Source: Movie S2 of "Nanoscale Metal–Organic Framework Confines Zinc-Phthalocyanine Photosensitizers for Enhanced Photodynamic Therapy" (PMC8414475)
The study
The authors load a poorly soluble light-activated drug, the zinc-phthalocyanine ZnP, into the pores of a hafnium-based nanoscale metal-organic framework (Hf-QC). They test the product, ZnP@Hf-QC, for photodynamic therapy, in which light makes the drug produce reactive oxygen species, on mouse colon cancer cells and tumours.

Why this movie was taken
It is part of the live imaging of cultured CT26 mouse colon cancer cells in the photodynamic therapy tests. The file caption says the cells were treated by ZnP@Hf-QC-mediated therapy; it does not say whether one of the two movies is a control, so the exact condition here is unsure. In the cell tests, light was given at 100 mW/cm² for 10 min (60 J/cm²); its timing relative to the first frame is not stated. Single panel, greyscale transmitted-light view, no fluorescent marker visible. Field 1.75 x 1.29 mm, scale bar 400 µm. The printed clock runs from 0 h to 1 d 22 h 2 min, about 2 h per frame.

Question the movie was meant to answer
How do the number, shape and behaviour of the cells change, if at all, over about two days?

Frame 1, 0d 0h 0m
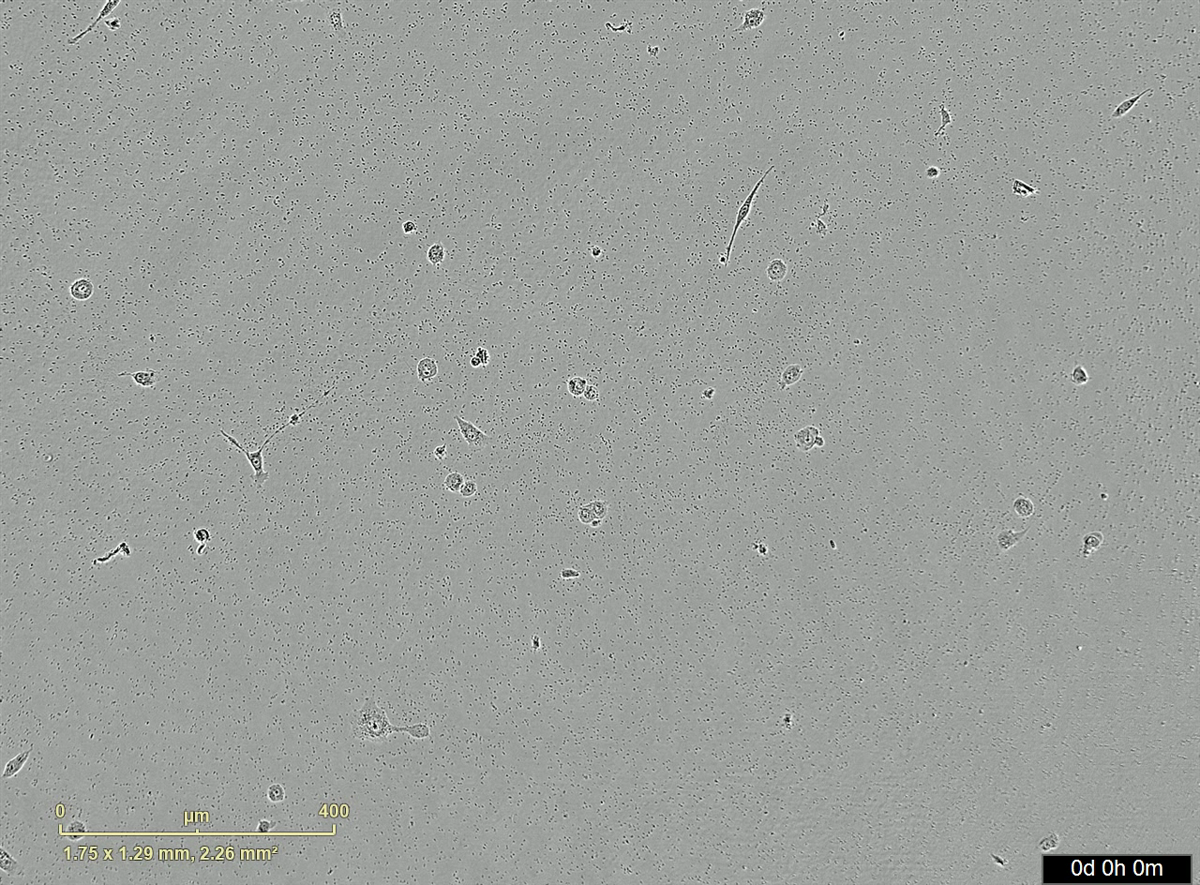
CT26 cells are mouse colon carcinoma cells that normally grip the substrate through integrin adhesions, spread or stretch using actin, crawl, and round up briefly to divide, typically about once a day or faster in good culture. The experiment probes whether they can keep doing this after ZnP@Hf-QC treatment. In light, ZnP passes energy to oxygen and makes singlet oxygen and other reactive species, which travel only a short way before oxidising nearby lipids and proteins; enough damage to membranes, mitochondria or lysosomes causes apoptosis or necrosis, while milder damage may be repaired.

At clock zero the population is very sparse and mixed, with only a few dozen cells or cell remnants in 2.26 mm². Some are clearly attached: a long bipolar spindle cell, a branched cell with thin processes, and a few flat, spread ones. Many others are round, singly or in pairs, which could mean recent seeding, mitosis or loss of adhesion. Small, dark, irregular bodies are probably dying cells or fragments. The fine specks between cells may be settled framework aggregates or debris; contrast alone cannot tell. One frame cannot show whether light has already been given, so later spreading, division or detachment must reveal the cells' fate.

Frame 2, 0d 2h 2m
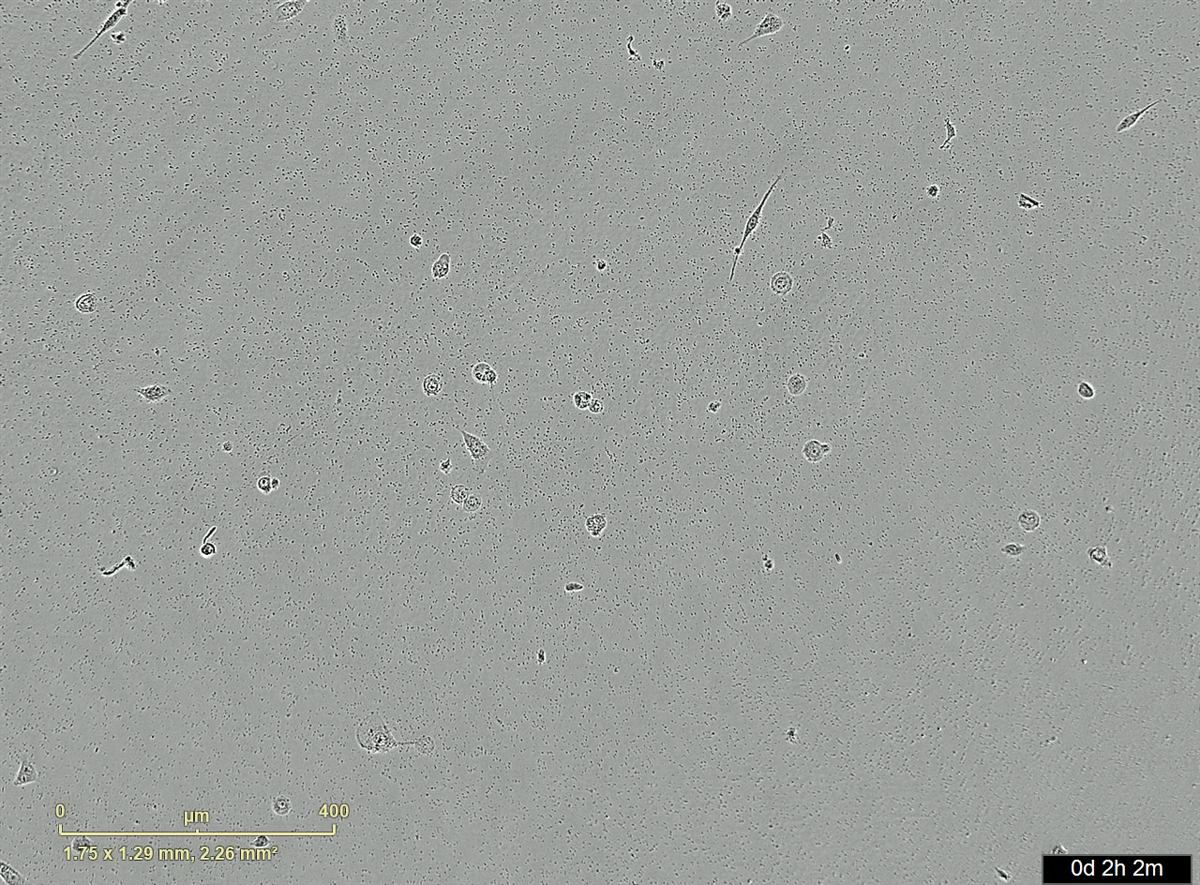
Some CT26 cells are now losing adhesion while others hold on, so the population is responding unevenly. The branched cell has withdrawn its processes and become a small, round body with a smaller one beside it, and a tiny remnant sits where one process ended. Actomyosin contraction on failing adhesions would do this; mitotic rounding is possible, but the unequal bodies and abandoned remnant make injury more likely.

The flat cell with a tethered lobe has turned pale, with a thin, ballooned outline around granular contents. One dark cluster has also become a larger clear sphere with dark contents. Both suggest membrane blistering and water entry, as when oxidised membranes or failing ion pumps lose volume control, though the movie cannot show the cause.

The long spindle and several spread cells remain attached, and one near the left side has flattened further. Most round cells have not spread, and no clear division is visible, though two hours between frames could hide one.

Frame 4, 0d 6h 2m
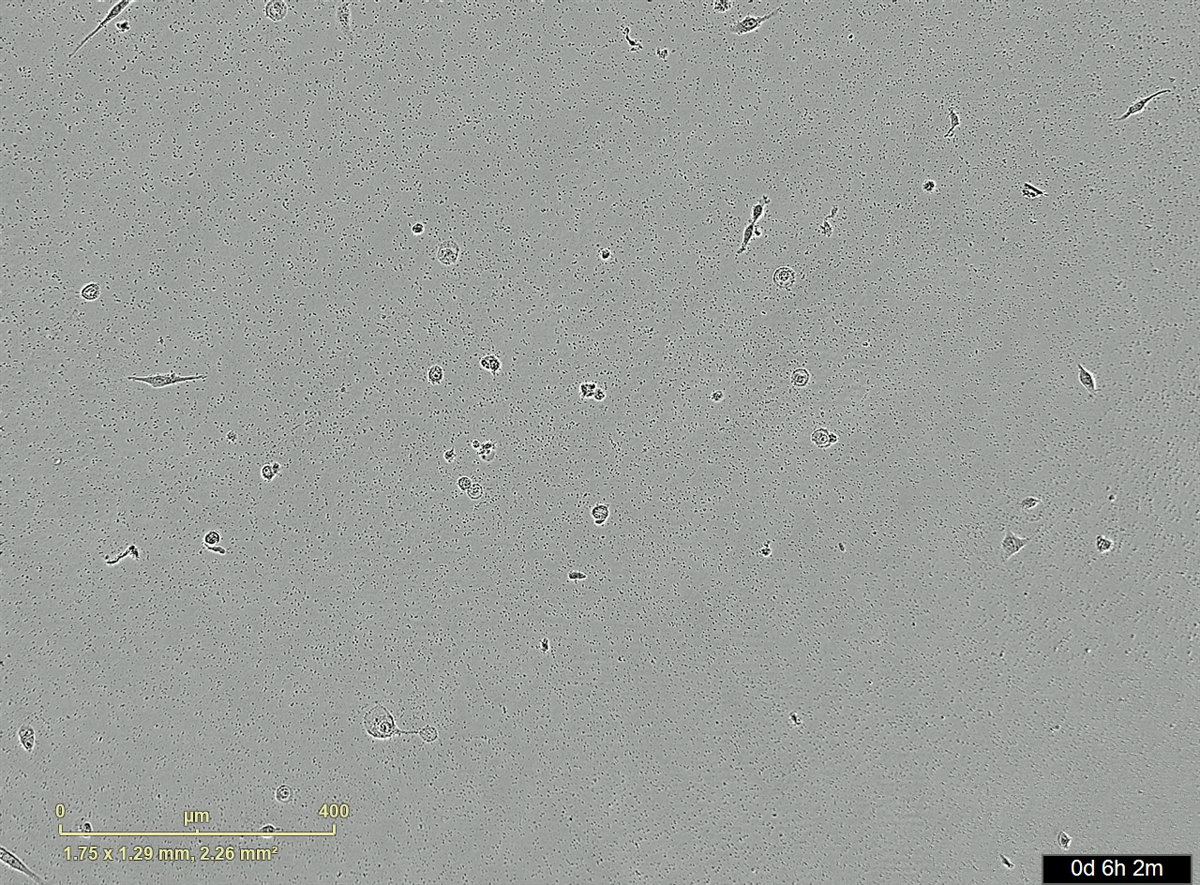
The CT26 population is splitting into cells that can still build adhesions and cells that are breaking down. The flattened cell on the left has polarised into a long spindle with a process at each end, extending steadily over four hours. On the far right, a compact round cell stayed round for two hours and then put out pointed processes, so roundness alone does not mark a dying cell. A neighbour below it has also spread into a triangle. All three need working actin and enough ATP.

The triangular cell near the centre first contracted, then broke into a cluster of small bodies, a sequence typical of apoptosis. A pale round cell on the right shrank to a small irregular remnant, and another cell swelled into a granular sphere, suggesting failed volume control. The tethered cell remains ballooned.

The original long spindle is now two tapered bodies along its former axis, with a small dark piece beside them. This could be division or collapse into fragments; whether both bodies spread should decide.

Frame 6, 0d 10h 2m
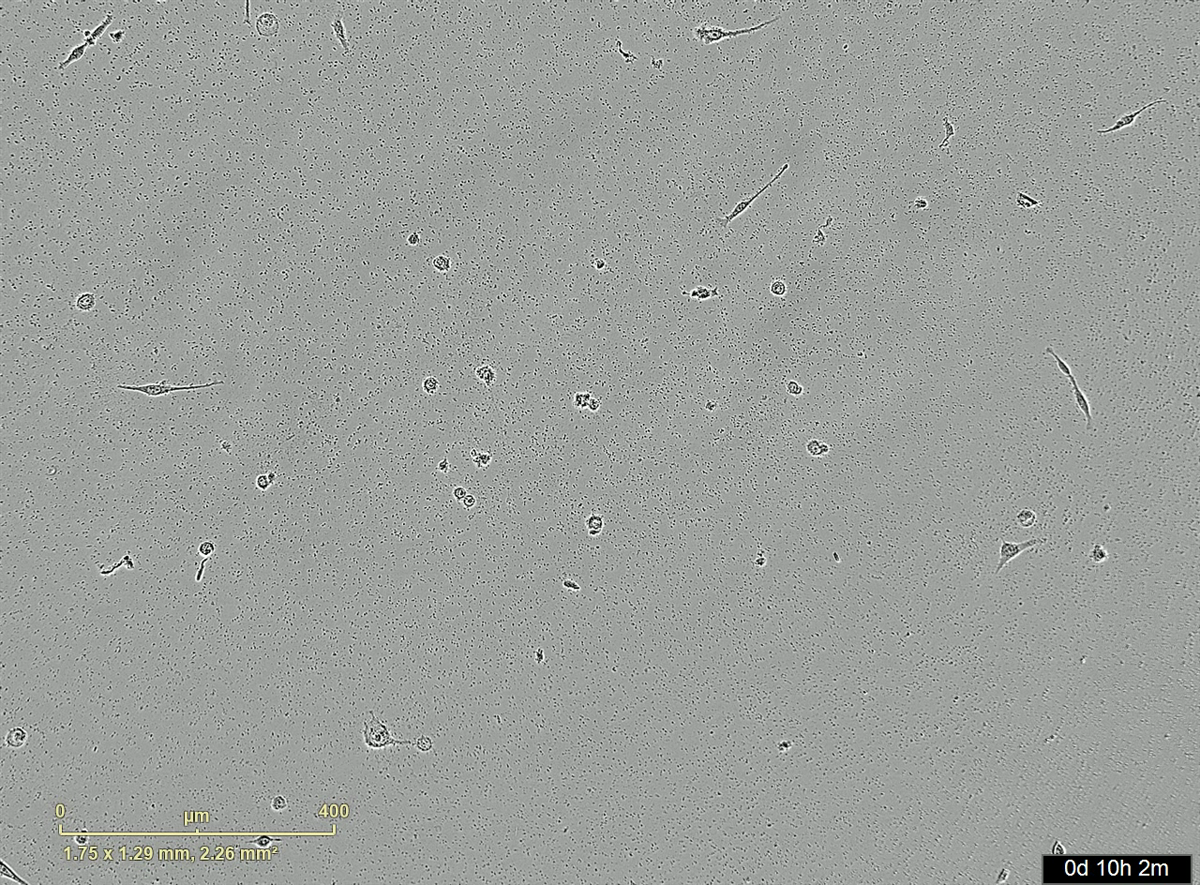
Some surviving CT26 cells are now completing the cell cycle, so the treatment has not stopped proliferation in every cell. The far-right cell that had put out processes rounded into two touching bodies by 8 h, and these have since re-spread as two elongated cells end to end. That is the expected sequence of mitotic rounding, cytokinesis and renewed adhesion. The two tapered bodies near the upper right have separated. One has become a long spindle, which favours division over collapse into fragments; the other rounded up and is now dark and irregular, so its survival is uncertain. The upper-left spindle now shows a similar paired form, possibly another division.

Injury continues elsewhere. A small cell above the growing triangular cell has swollen into a clear sphere, while several pale round cells have shrunk without spreading. The tethered cell has lost its balloon and gained pointed edges, which could mean recovered volume control and new protrusions, or a ruptured membrane collapsing onto its remaining attachments.

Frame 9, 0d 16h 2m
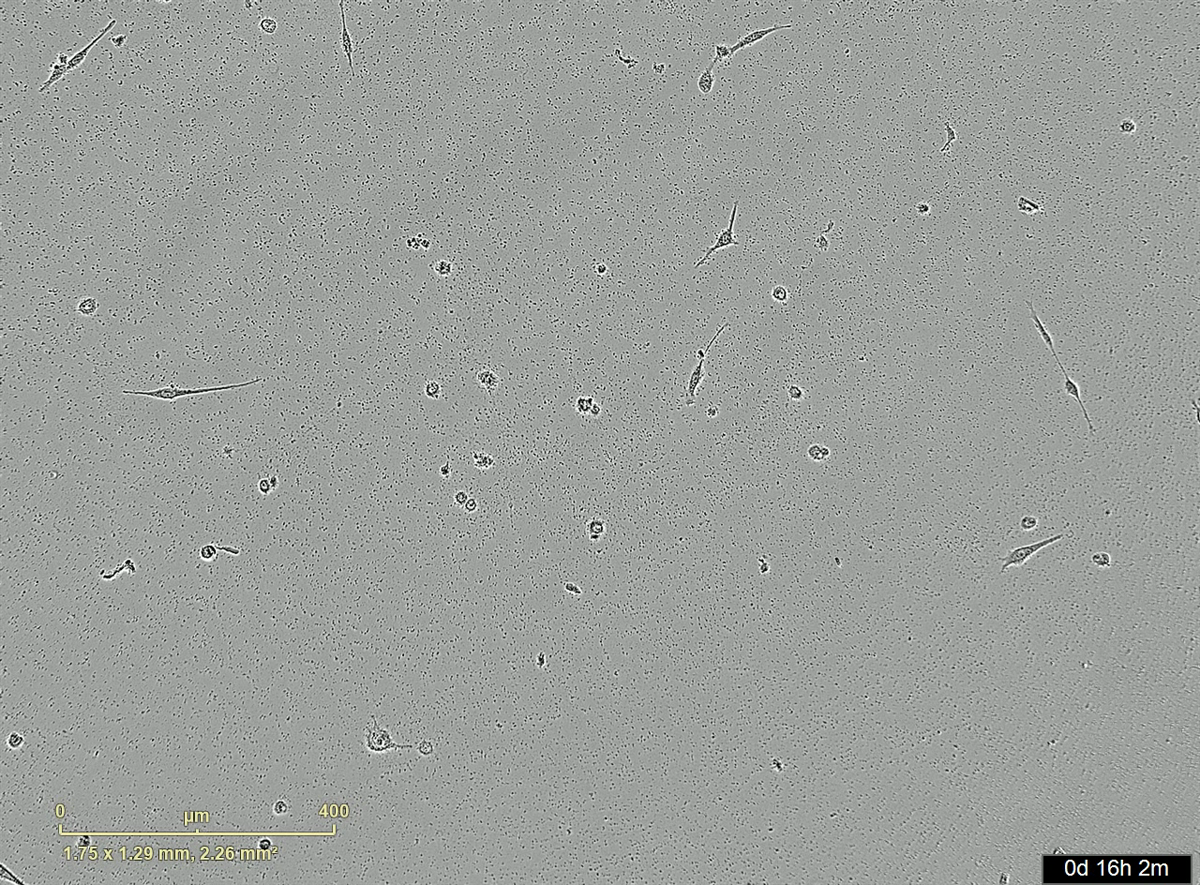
The surviving CT26 cells keep crawling and dividing, while others lose adhesion without recovering. At the top, an elongated cell contracted by 12 h, became two joined bodies by 14 h, and now forms two separating, unequally spread cells. This is probably another division, although a small body between them leaves its quality uncertain. The upper-left pair had also pulled about 115 µm apart by 12 h, joined only by a thin strand, which supports division there; the two have since slid back together and overlap. The dark daughter I doubted is alive: it crawled roughly 100 µm and put out a long process, which strengthens the case that the original spindle divided. Its sister also moved and is reshaping its protrusions, so both retain working actin and adhesion turnover.

By contrast, a spindle near the upper right and another at the bottom rounded by 12 h and have stayed round for four hours, longer than a typical mitosis, suggesting injury or mitotic arrest. A small round cell in the upper middle broke into several bodies between 14 and 16 h, as in apoptosis. Several swollen spheres shrank, probably late collapse. The tethered cell has barely changed, favouring a ruptured remnant over recovery.

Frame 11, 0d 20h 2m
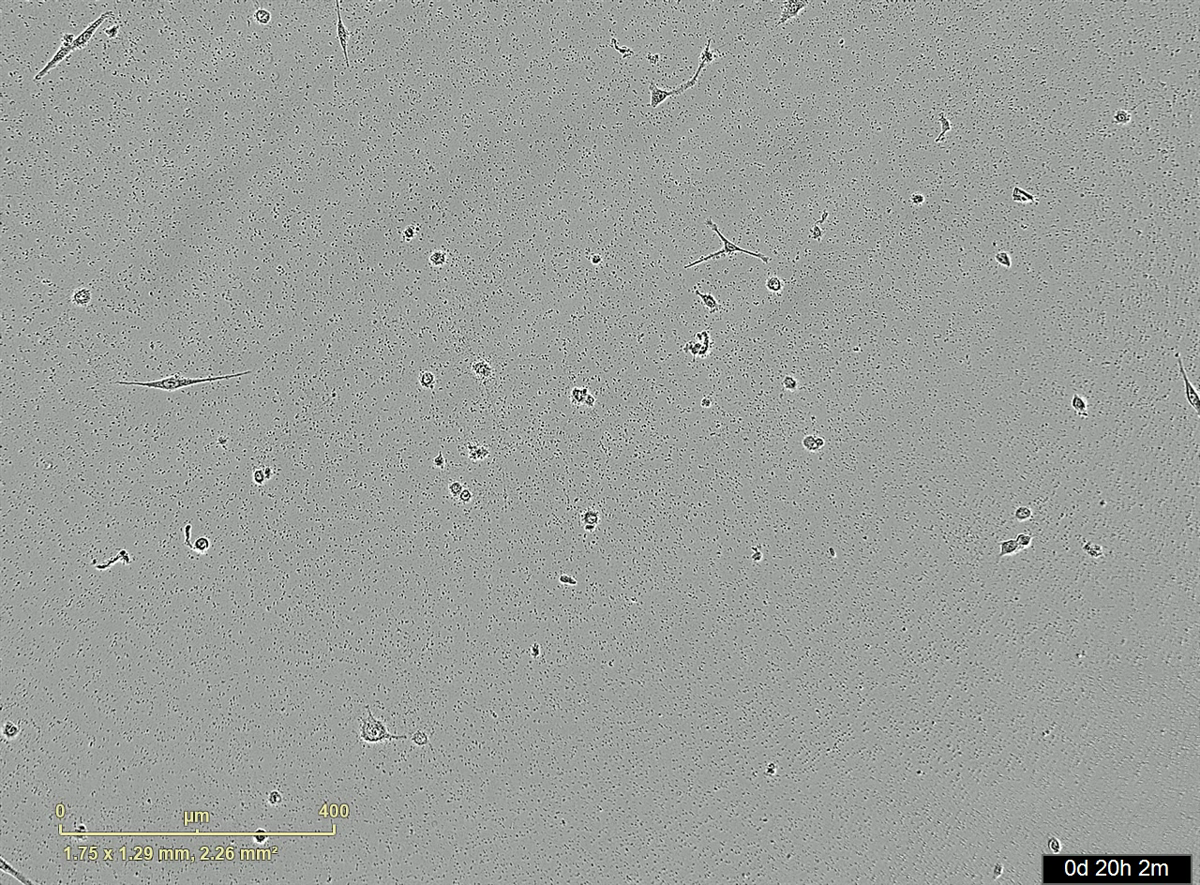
Both daughters of the original long spindle are rounding up again, about 12 to 14 h after they were born, so this surviving CT26 lineage is probably cycling at a brisk pace. The upper one rounded into a dark, two-lobed body by 18 h; by 20 h a large three-armed cell and a smaller tapered one occupy its place, probably unequally spread daughters. The lower one withdrew its processes and is now a curved cluster of dark lobes around a paler centre. That could be apoptosis, or a dividing cell that is blebbing, since blebs form in cytokinesis and spreading as well as in apoptosis (PMC6391022). Shape alone cannot decide; re-spreading would. The triangular cell at the lower right shortened into two joined bodies; division is likely, but respreading must confirm it.

At the top, the daughters have moved apart, one toward the field edge and the other broadening at its front while trailing a long process, which strengthens the case for division. The far-right sisters have separated and become compact, perhaps preparing for another mitosis or losing adhesion.

The upper-left pair still overlap end to end after having pulled apart at 12 h. Most isolated round cells still have not spread, suggesting lasting injury.

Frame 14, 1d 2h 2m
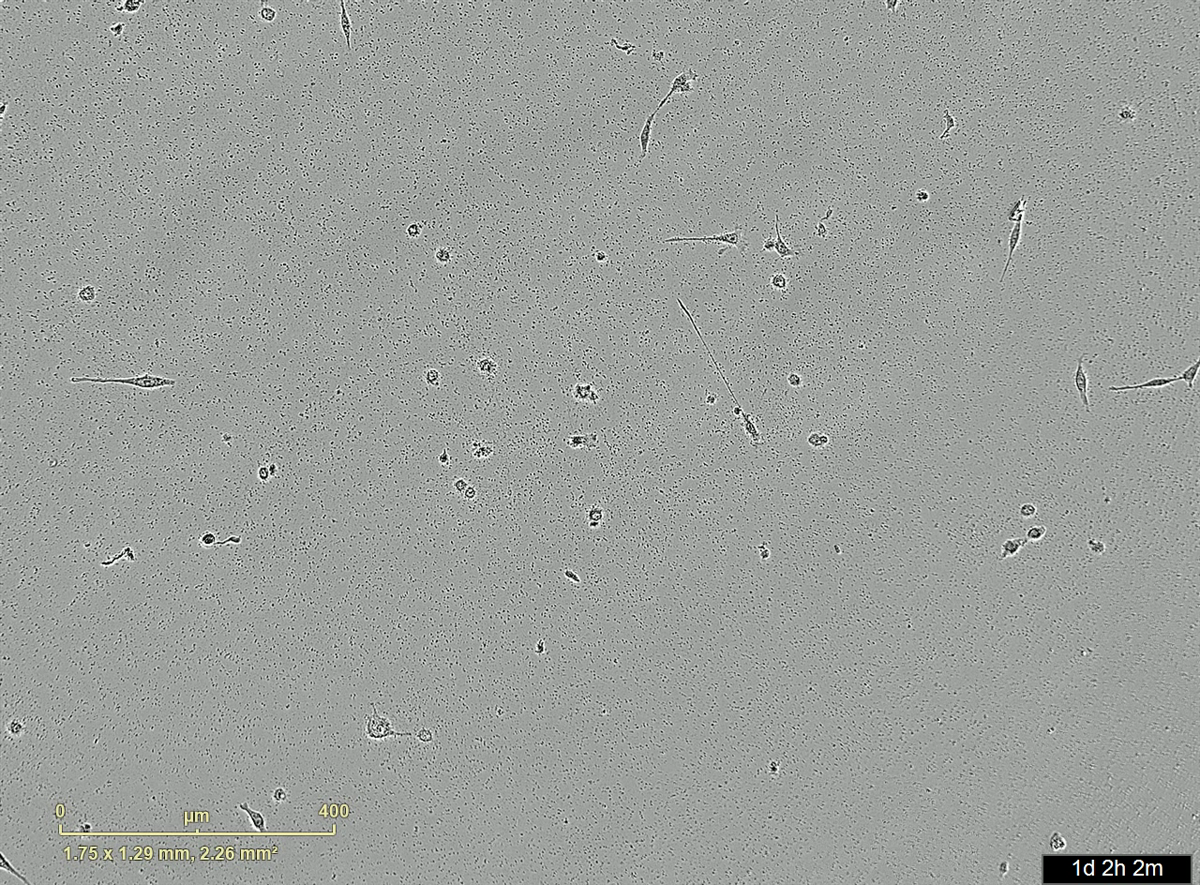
The surviving CT26 cells are dividing, recovering their shape and crawling, so the attached group is probably growing. The lobed central cluster probably was a dividing cell that blebbed: by 22 h it was gone and two spindles and a small elongated cell occupied the area, one more than the tapered cell already there and a single survivor would give. The upper-left pair came fully apart by 22 h, completing that division. The left of the two top daughters rounded into two dark lobes by 24 h, and two cells joined by a strand stand there now. This is probably its second division, about 10 h after its first, though the small lumpy body it trailed might be the second cell. The bottom cell that had stayed round since about 12 h has re-spread, so even long rounding can be reversible; repair or delayed exit from mitosis could explain it.

The far-right sisters also re-elongated, and another end-to-end pair now lies at the right edge, probably a new division. The lower-right pair re-spread as two spindles, supporting division, before contracting again.

One central cell crawled about 180 µm in four hours while its rear tip stayed put, drawing out a thin tail about 200 µm long: the front pulls, but rear adhesions have not released. Most isolated round cells remain unchanged, consistent with lasting injury or death.

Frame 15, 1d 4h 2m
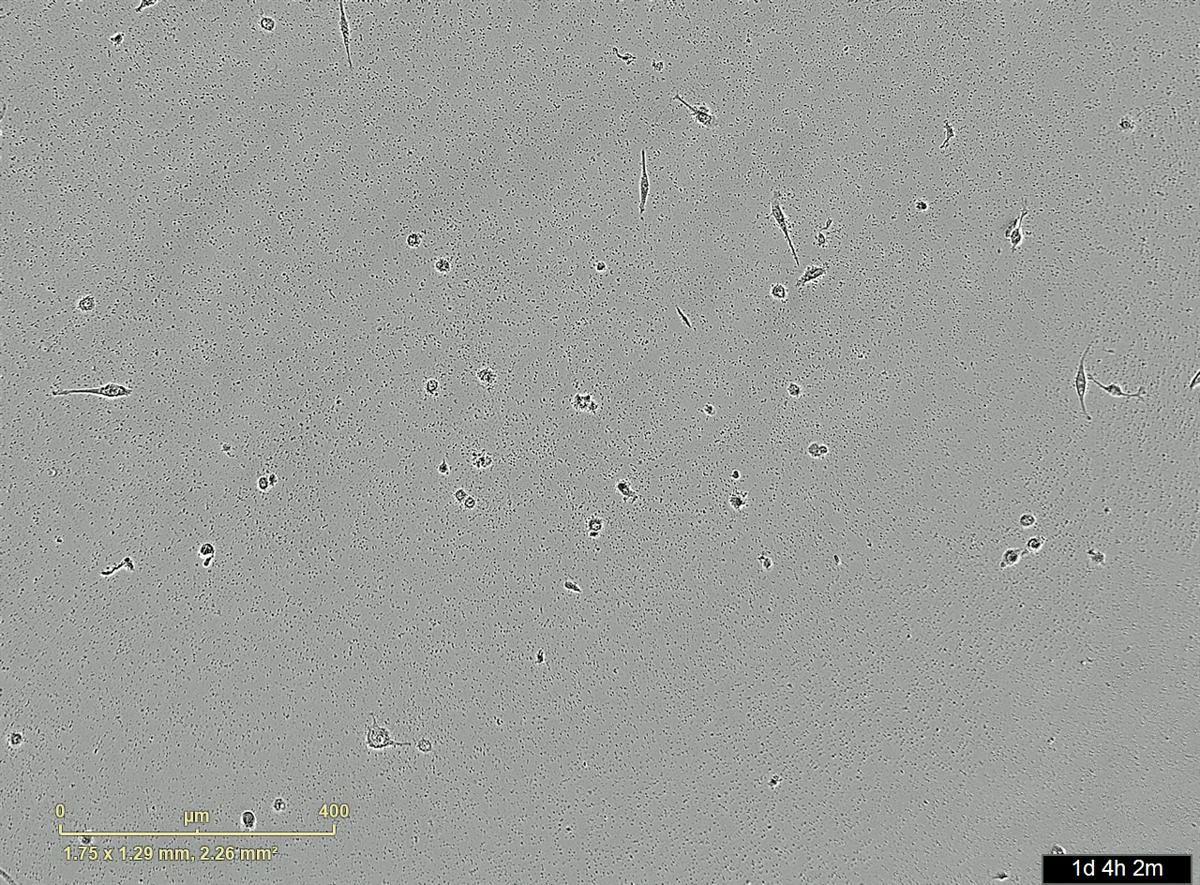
The surviving CT26 cells are crawling fast, and one has broken free of its own rear. The central cell's thin tail has gone. A slim sliver about 35 µm long remains at the old anchor point, and the cell body is about 100 µm further on, now compact with a rough, ruffled or blebbing edge, beside a separate small body that had ridden along the tail. The tail probably tore under actomyosin tension because its tip adhesions held, leaving a cytoplasmic fragment; rear retraction in crawling cells can do this without killing them, but this cell's rounding leaves its health open. A second, compact cell has meanwhile crawled in from the upper left and lies about 160 µm away.

The two cells at the top have lost the strand joining them and moved apart. The right-edge pair has also separated, favouring division, and one of them now reaches the lower far-right sister. Near the upper centre, two well-spread cells lie where a tailed spindle and a branched cell were converging; two hours is too coarse to say which is which.

The upper far-right sister has shortened against a crinkled dark remnant that has lain there since the start, and the re-spread bottom cell is round again, so its recovery was either brief or is leading into mitosis. The isolated round cells remain unchanged.

